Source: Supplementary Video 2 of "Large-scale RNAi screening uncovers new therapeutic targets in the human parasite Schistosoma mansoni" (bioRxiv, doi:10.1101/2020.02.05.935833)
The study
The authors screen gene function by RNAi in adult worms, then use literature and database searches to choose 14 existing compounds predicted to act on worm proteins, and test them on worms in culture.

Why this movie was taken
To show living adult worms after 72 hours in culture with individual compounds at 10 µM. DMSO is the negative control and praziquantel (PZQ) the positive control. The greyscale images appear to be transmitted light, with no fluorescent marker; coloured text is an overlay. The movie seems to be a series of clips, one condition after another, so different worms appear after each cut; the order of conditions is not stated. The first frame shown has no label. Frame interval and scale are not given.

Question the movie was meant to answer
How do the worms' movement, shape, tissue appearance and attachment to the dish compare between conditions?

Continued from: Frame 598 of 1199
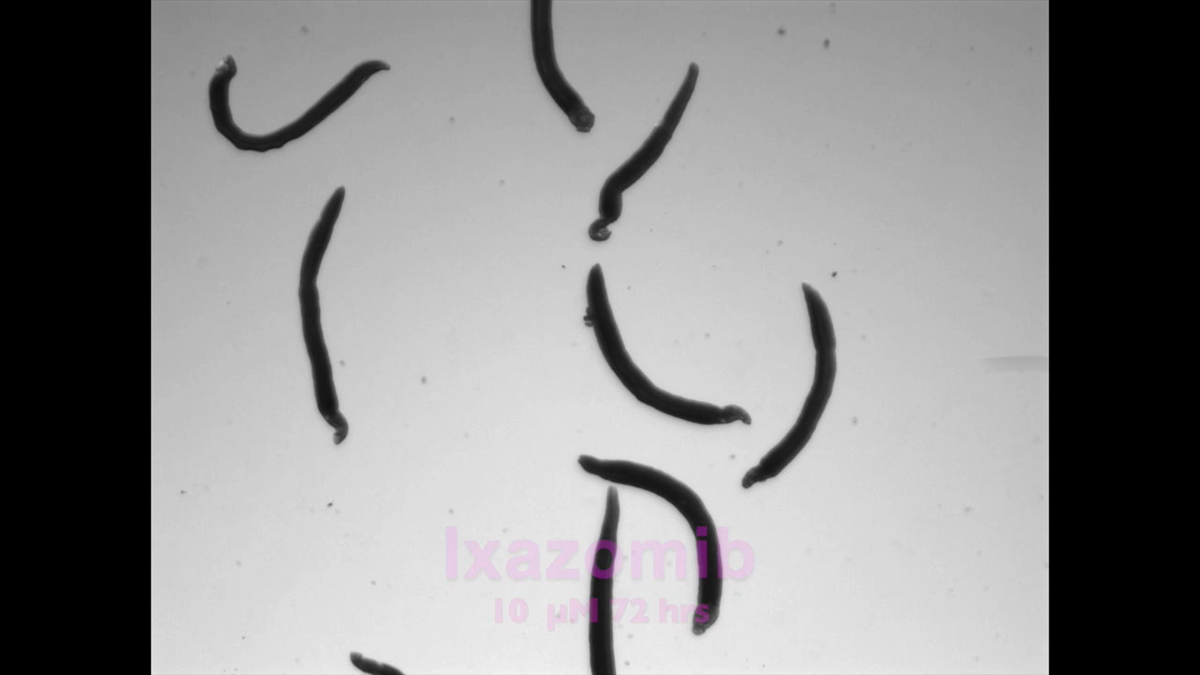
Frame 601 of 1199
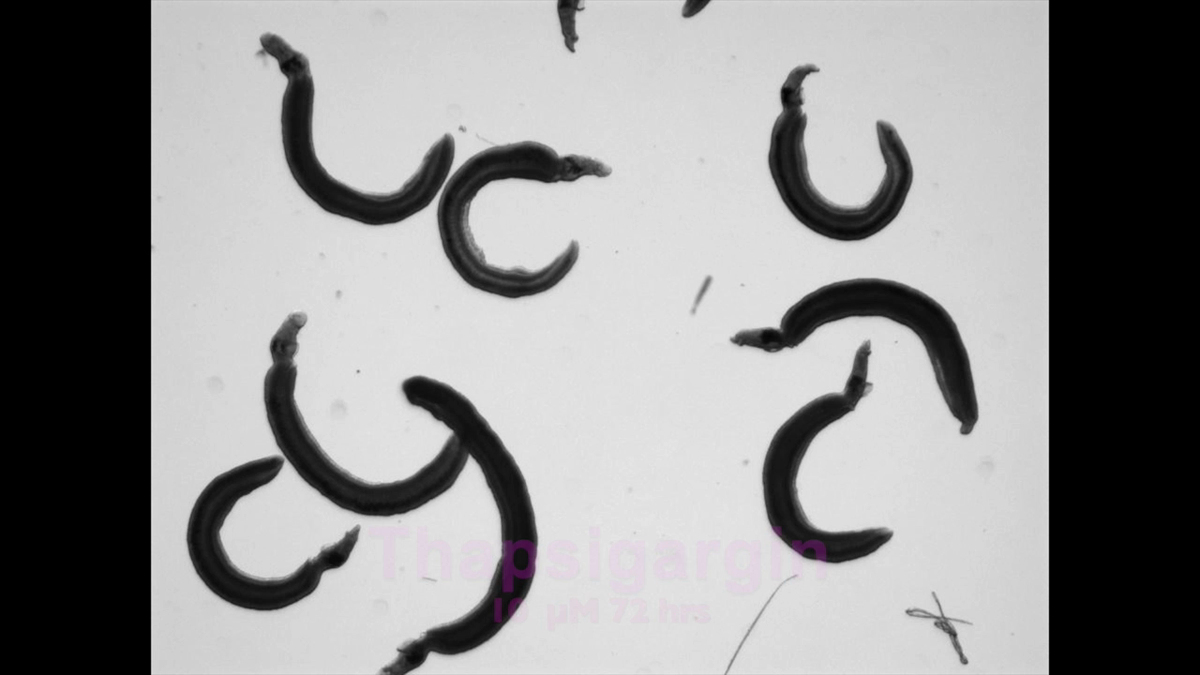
These worms spent 72 hours in 10 µM thapsigargin, and their trunk muscles appear to hold a shared curl. Most of the roughly eight worms largely in view form open, thick-bodied C- or U-shapes, while the forebodies stick out as narrow, paler necks. From other work, thapsigargin blocks SERCA, the pump that returns calcium to the endoplasmic and sarcoplasmic reticulum. Slow calcium clearance could keep longitudinal muscle contracted, perhaps more strongly on one face, but calcium-store depletion could instead weaken contraction and leave a passive curl.

These worms keep longer bodies than the praziquantel crescents, although magnification may differ. Pale bands along several flanks may be the edges of the gynecophoric folds. One C-shaped worm has an irregular, translucent inner margin, and several necks look ragged, so tegument damage is possible, perhaps through ER stress, but without CB-5083-sized blisters. The clip has only just begun, so movement and sucker grip remain unjudged.

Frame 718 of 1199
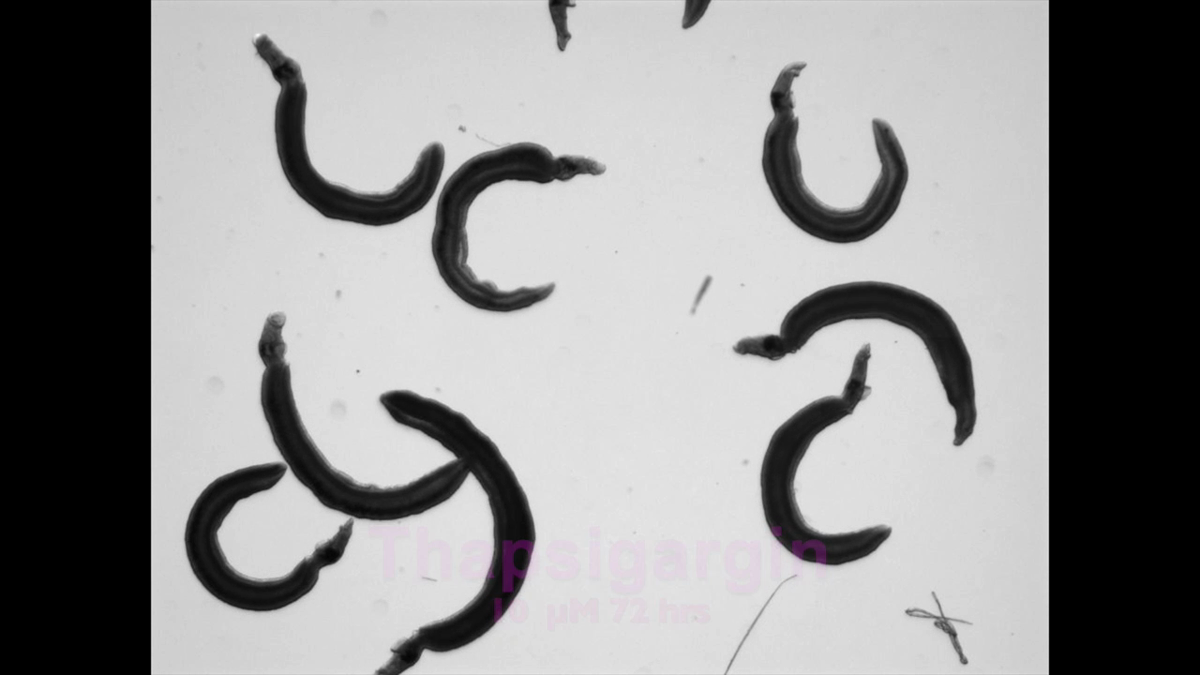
The thapsigargin-treated worms still have working muscle, but it produces slow, local contractions, mostly in the hindbody, on top of a shared curl that barely changes. The large crossing worm gradually swings its blunt tail outward and draws it to a point while its flanks become wavy. The upper C-shaped worm flattens its mid-body bend and pulls in and narrows its tail, and the arched worm pinches its tail tip. The heads largely keep their posture, the reverse of the head-biased movement under ixazomib.

These contractions argue against a purely passive curl. If SERCA is blocked, calcium entering from outside could still trigger contraction, while slow clearance could make it sluggish and sustain tone; the movie cannot show calcium.

Several worms slide slightly while specks stay put, suggesting weak sucker grip. The C-shaped worm's irregular inner margin, earlier read as possible damage, bunches as its body reshapes, so it may be a gynecophoric fold. No new surface breakdown appears.

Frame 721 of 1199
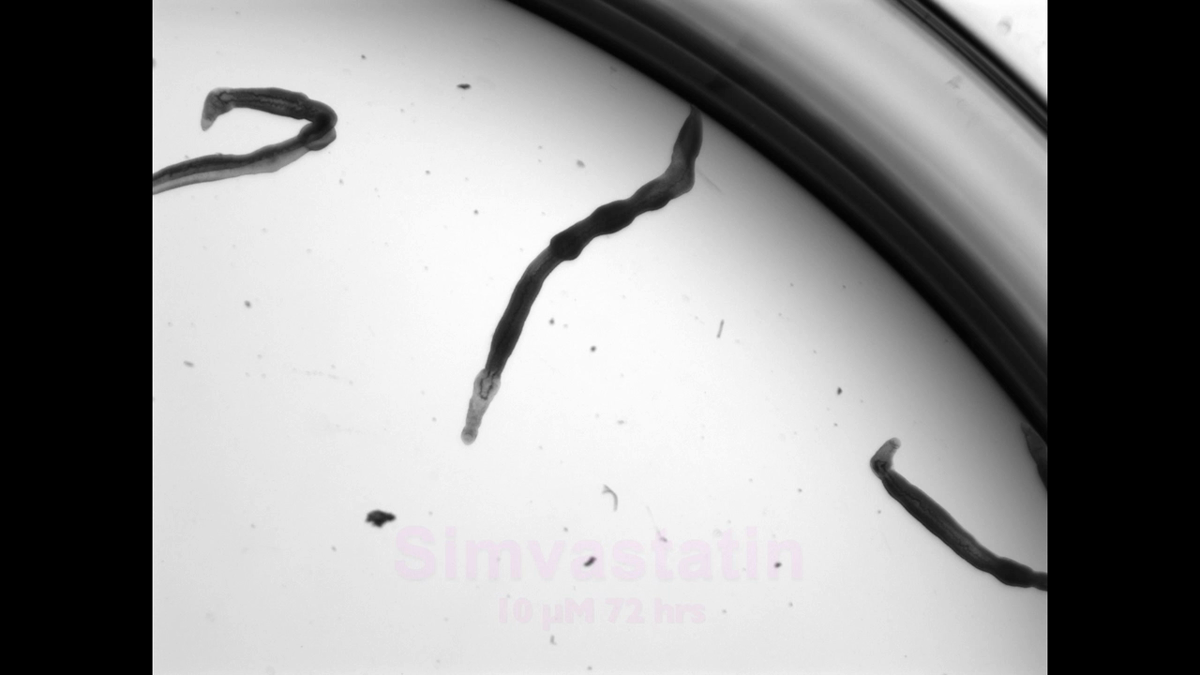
These are different worms after a cut, three mostly in view and a fourth at the dish wall, held 72 hours in 10 µM simvastatin, and their bodies still look supple. They are long and slender, in varied postures, without the praziquantel crescents or the shared thapsigargin curl. The central worm's alternating swellings and narrowings could be local circular and longitudinal contraction, or a twisting flat body; a single moment cannot tell.

Pale heads and translucent flanks let internal structure through, including a dark forked outline behind the central worm's head, probably the gut dividing near the ventral sucker. The tissue therefore looks less condensed than in the p97-inhibited worms, and margins lack blisters or fringes.

From other work, simvastatin blocks HMG-CoA reductase; schistosomes take sterols from the host but need mevalonate for isoprenoids such as dolichol and prenyl groups. Gradual depletion might spare gross structure at this stage. Movement and grip remain unjudged.

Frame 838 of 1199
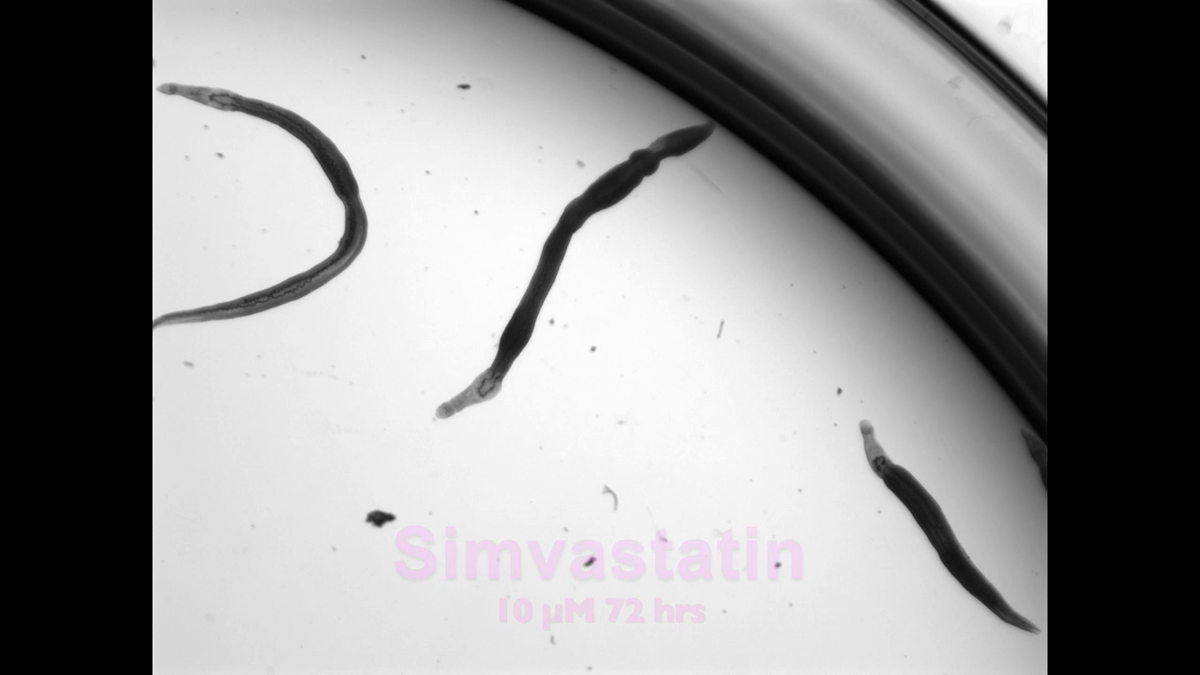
The simvastatin-treated worms still have coordinated nerves, muscles and probably working suckers, closer to DMSO than any other treatment so far. In the three main worms, the forebody next to the gut fork barely shifts while the parts on either side move, the same anchoring pattern as in DMSO, probably ventral-sucker grip. The left worm steadily opens its hairpin into a broad arc and extends its bent head, as relaxing one longitudinal muscle band while the opposite one pulls would do. The central worm swings its head sideways late, then partly back, as its waist shifts toward the tail, so the swellings are not a fixed deformity. The right-hand worm straightens its hooked head and draws its tail in, ending shorter and thicker.

The left worm's hindbody turns or flattens to reveal a zigzag line, probably gut, and margins stay intact. Movement seems less vigorous than DMSO coiling. Mevalonate depletion may be incomplete, or its products may outlast 72 hours.

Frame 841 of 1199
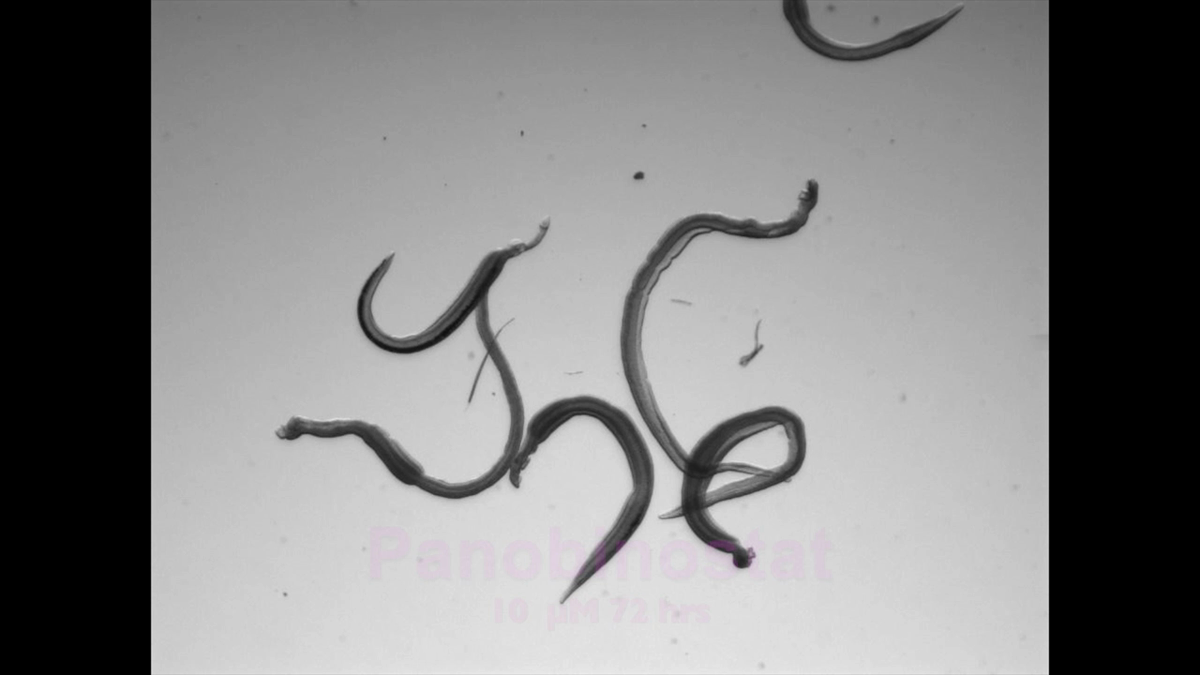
These are different worms after a cut, held 72 hours in 10 µM panobinostat, and the head end looks most altered. Several of the six worms in view have dark, crumpled head ends with small knobs or tufts, and the left C-shaped worm's forebody narrows to a thin, twisted neck, unlike the smooth, pale simvastatin heads. Tightly contracted head muscle could explain this, as could tegument breakdown, collapsed suckers or stuck debris; a single moment cannot choose between them.

The trunks look better preserved: long, tapering, mostly smooth and translucent enough to show pale flank bands, perhaps gynecophoric folds. Their varied arcs and loops argue against praziquantel-like shortening.

From other work, panobinostat broadly inhibits histone deacetylases, raising histone acetylation and disrupting gene expression; the HDAC inhibitor trichostatin A kills schistosomes in culture (PMC5404884). The head's suckers, nerves and oesophageal glands may be especially vulnerable, but that is a guess. Movement and grip remain unjudged.

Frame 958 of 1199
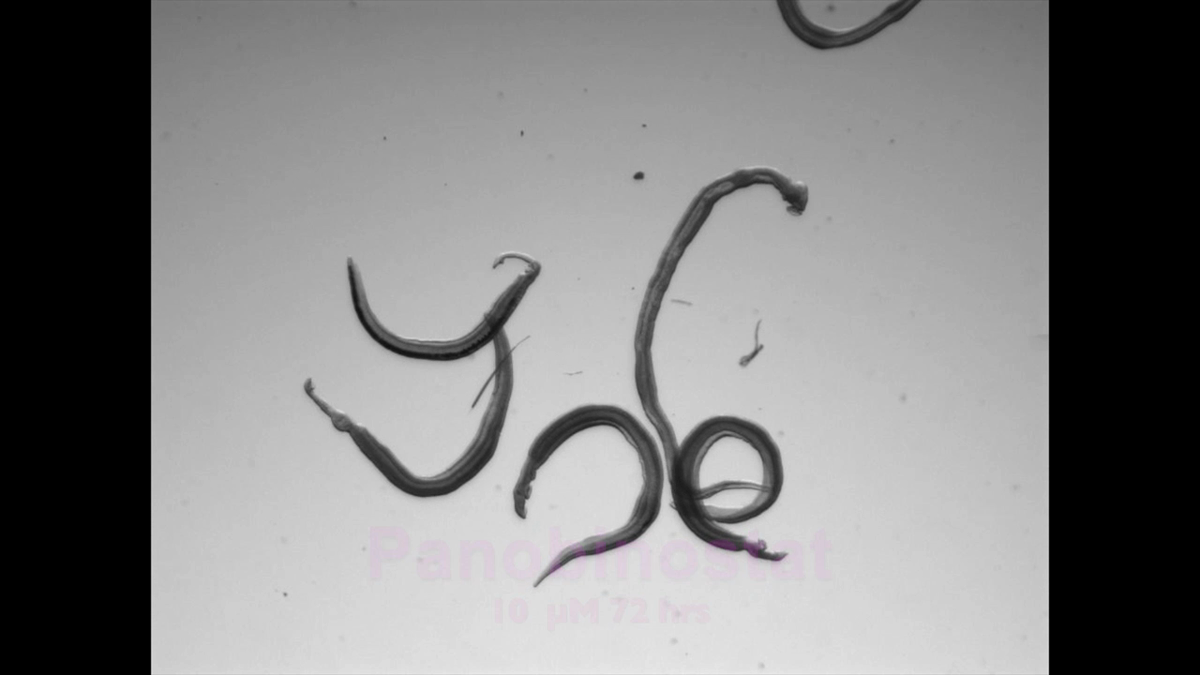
The panobinostat-treated worms still have coordinated nerves and trunk muscle, moving more than any treated group except perhaps the simvastatin worms. The left C-shaped worm opens and recurls twice, the second time almost straightening, before its thin neck swings across and hooks back, probably through alternating longitudinal contraction. Its lower neighbour shortens its hindbody with a brief bulge, then re-extends; the looped worm tightens into a ring.

The lower neighbour's crumpled head unfolds into a slender neck, with a knob behind it that is probably the ventral sucker, and the looped worm's dark head also extends. Contraction therefore explains part of the crumpled appearance, though the central worm's head stays ragged, so local damage remains possible.

Neck bases wander by a body width or more, without the DMSO worms' steady anchor points, although the lower neighbour's neck pauses nearly in place mid-clip. This suggests weak or intermittent sucker grip. Altered gene expression may impair attachment or surface upkeep before contractility, but that is a guess.

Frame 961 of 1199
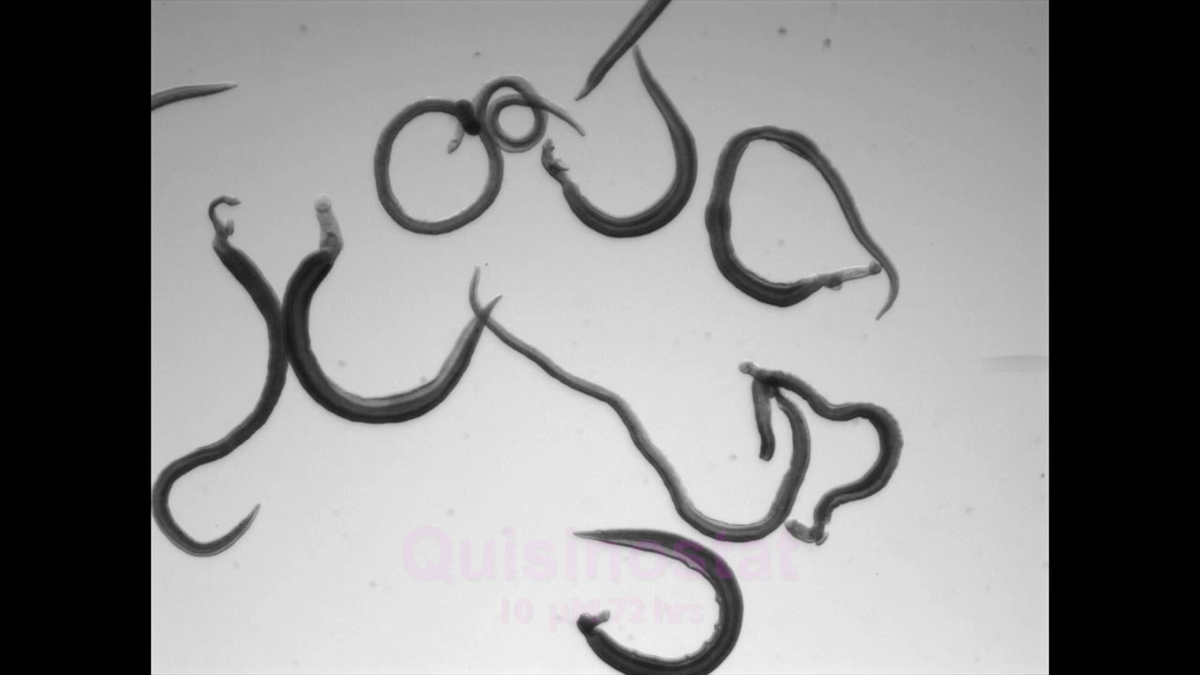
These are different worms after a cut, about ten wholly or partly in view, held 72 hours in 10 µM quisinostat, and the head end again looks most altered, as under panobinostat. Several dark trunks narrow abruptly into thin, paler forebodies with side knobs, some probably ventral suckers in profile. One left-hand worm has a smooth, pale forebody ending in a round tip, probably the oral sucker, whereas its neighbour's head is hooked and knobbly. Panobinostat heads later unfolded, so crumpling alone does not show tissue collapse.

The lowest worm's bumpy inner flank and a right-hand worm's uneven margin could reflect tegument damage or puckering over contracted muscle. Long coils, arcs and waves argue against uniform praziquantel-like shortening.

From other work, quisinostat, like panobinostat, is a hydroxamate histone deacetylase inhibitor. The similar appearance is consistent with a shared target, probably through disturbed gene expression, but does not prove it. Movement and grip remain unjudged.

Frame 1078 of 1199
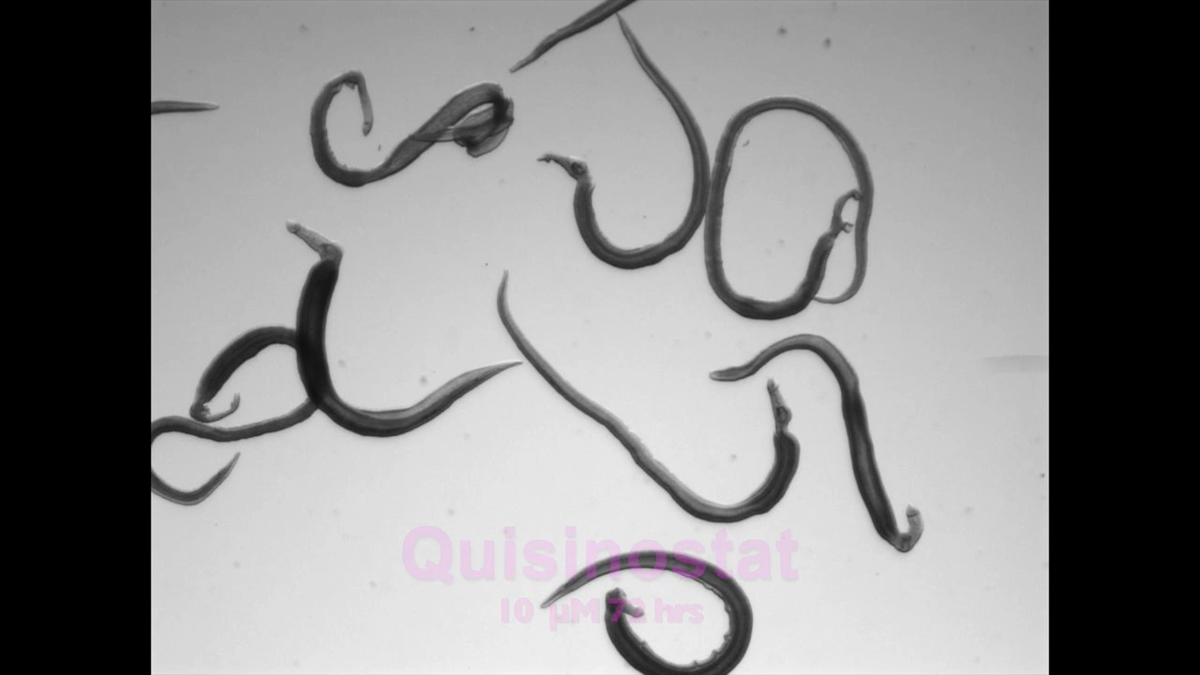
The quisinostat-treated worms still have nerves and trunk muscle that produce large, independent movements, stronger than under panobinostat and approaching DMSO. The right-hand wavy worm straightens quickly early on, then hooks its head sideways more slowly. The far-left worm swings its forebody outward and down into a hairpin while its hindbody moves less, as one-sided longitudinal contraction would do. The upper worm unwinds its forebody ring, and later its tail coil broadens into a translucent sheet, probably gynecophoric folds opening.

Pale forebodies repeatedly extend and hook, so contraction explains much of their crumpled appearance. The wavy worm's uneven margin also smooths as it straightens, favouring puckering, but the lowest worm's inner-flank bumps persist as it curls tighter, so local tegument damage remains possible.

Anchoring differs between worms. The far-left worm's neck sweeps across several body widths, but its neighbour swings a smooth forebody from one side to the other about a neck base that shifts only about half a body width, and the upper central worm's neck holds nearly still after an early jump while its mouth end turns. Those two may still grip with the ventral sucker, so HDAC inhibition has not abolished attachment in every animal.

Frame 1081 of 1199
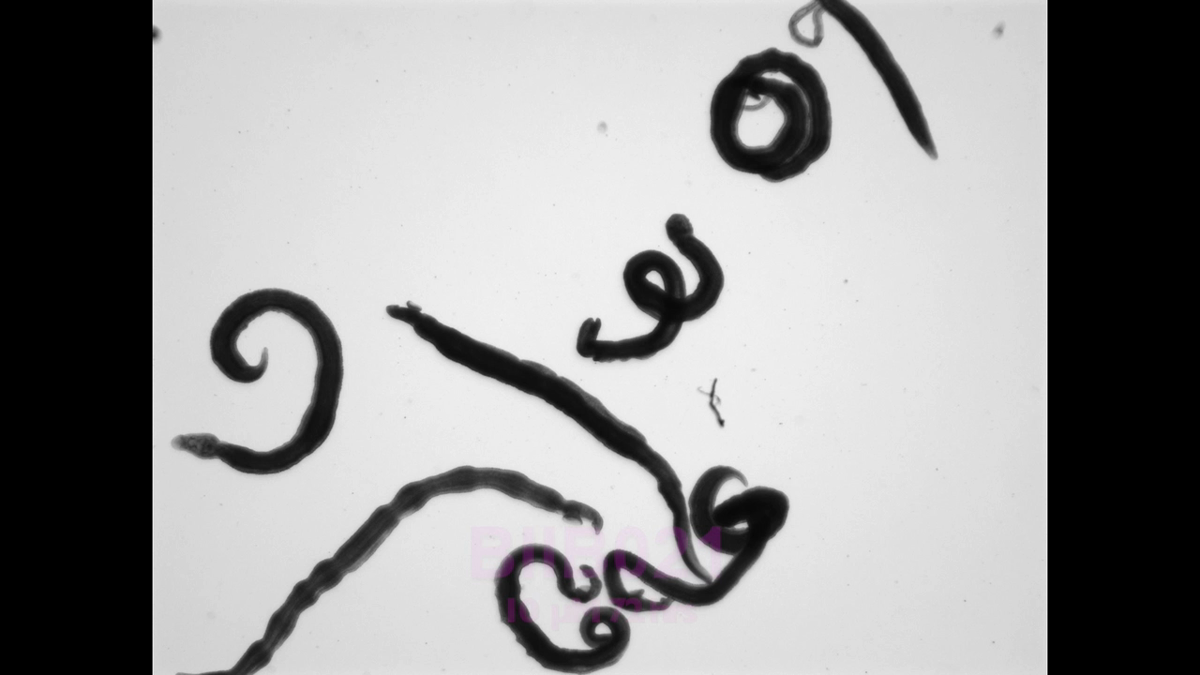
These are different worms after a cut, about eight wholly or partly in view, held 72 hours in 10 µM BIIB021, and many of their bodies are tightly wound. One forms a double ring, another a corkscrew, and the lower worms coil or fold, consistent with longitudinal muscle contracting on one side. Two long worms remain extended, so this is not uniform praziquantel-like shortening.

Most trunks are opaque, suggesting contracted or condensed tissue, although stronger image contrast could add to this. Their scalloped margins could be puckering over contracted muscle or early tegument damage, but no large CB-5083-like blisters stand off. The long lower-left worm is more translucent, with swellings and waists, so the response varies.

From other work, BIIB021 blocks HSP90's ATP pocket, preventing the chaperone from stabilising many signalling proteins. Their gradual loss could disturb muscle control and tegument upkeep, whereas p97 and proteasome inhibitors act later, at protein disposal. Movement and sucker grip remain unjudged.

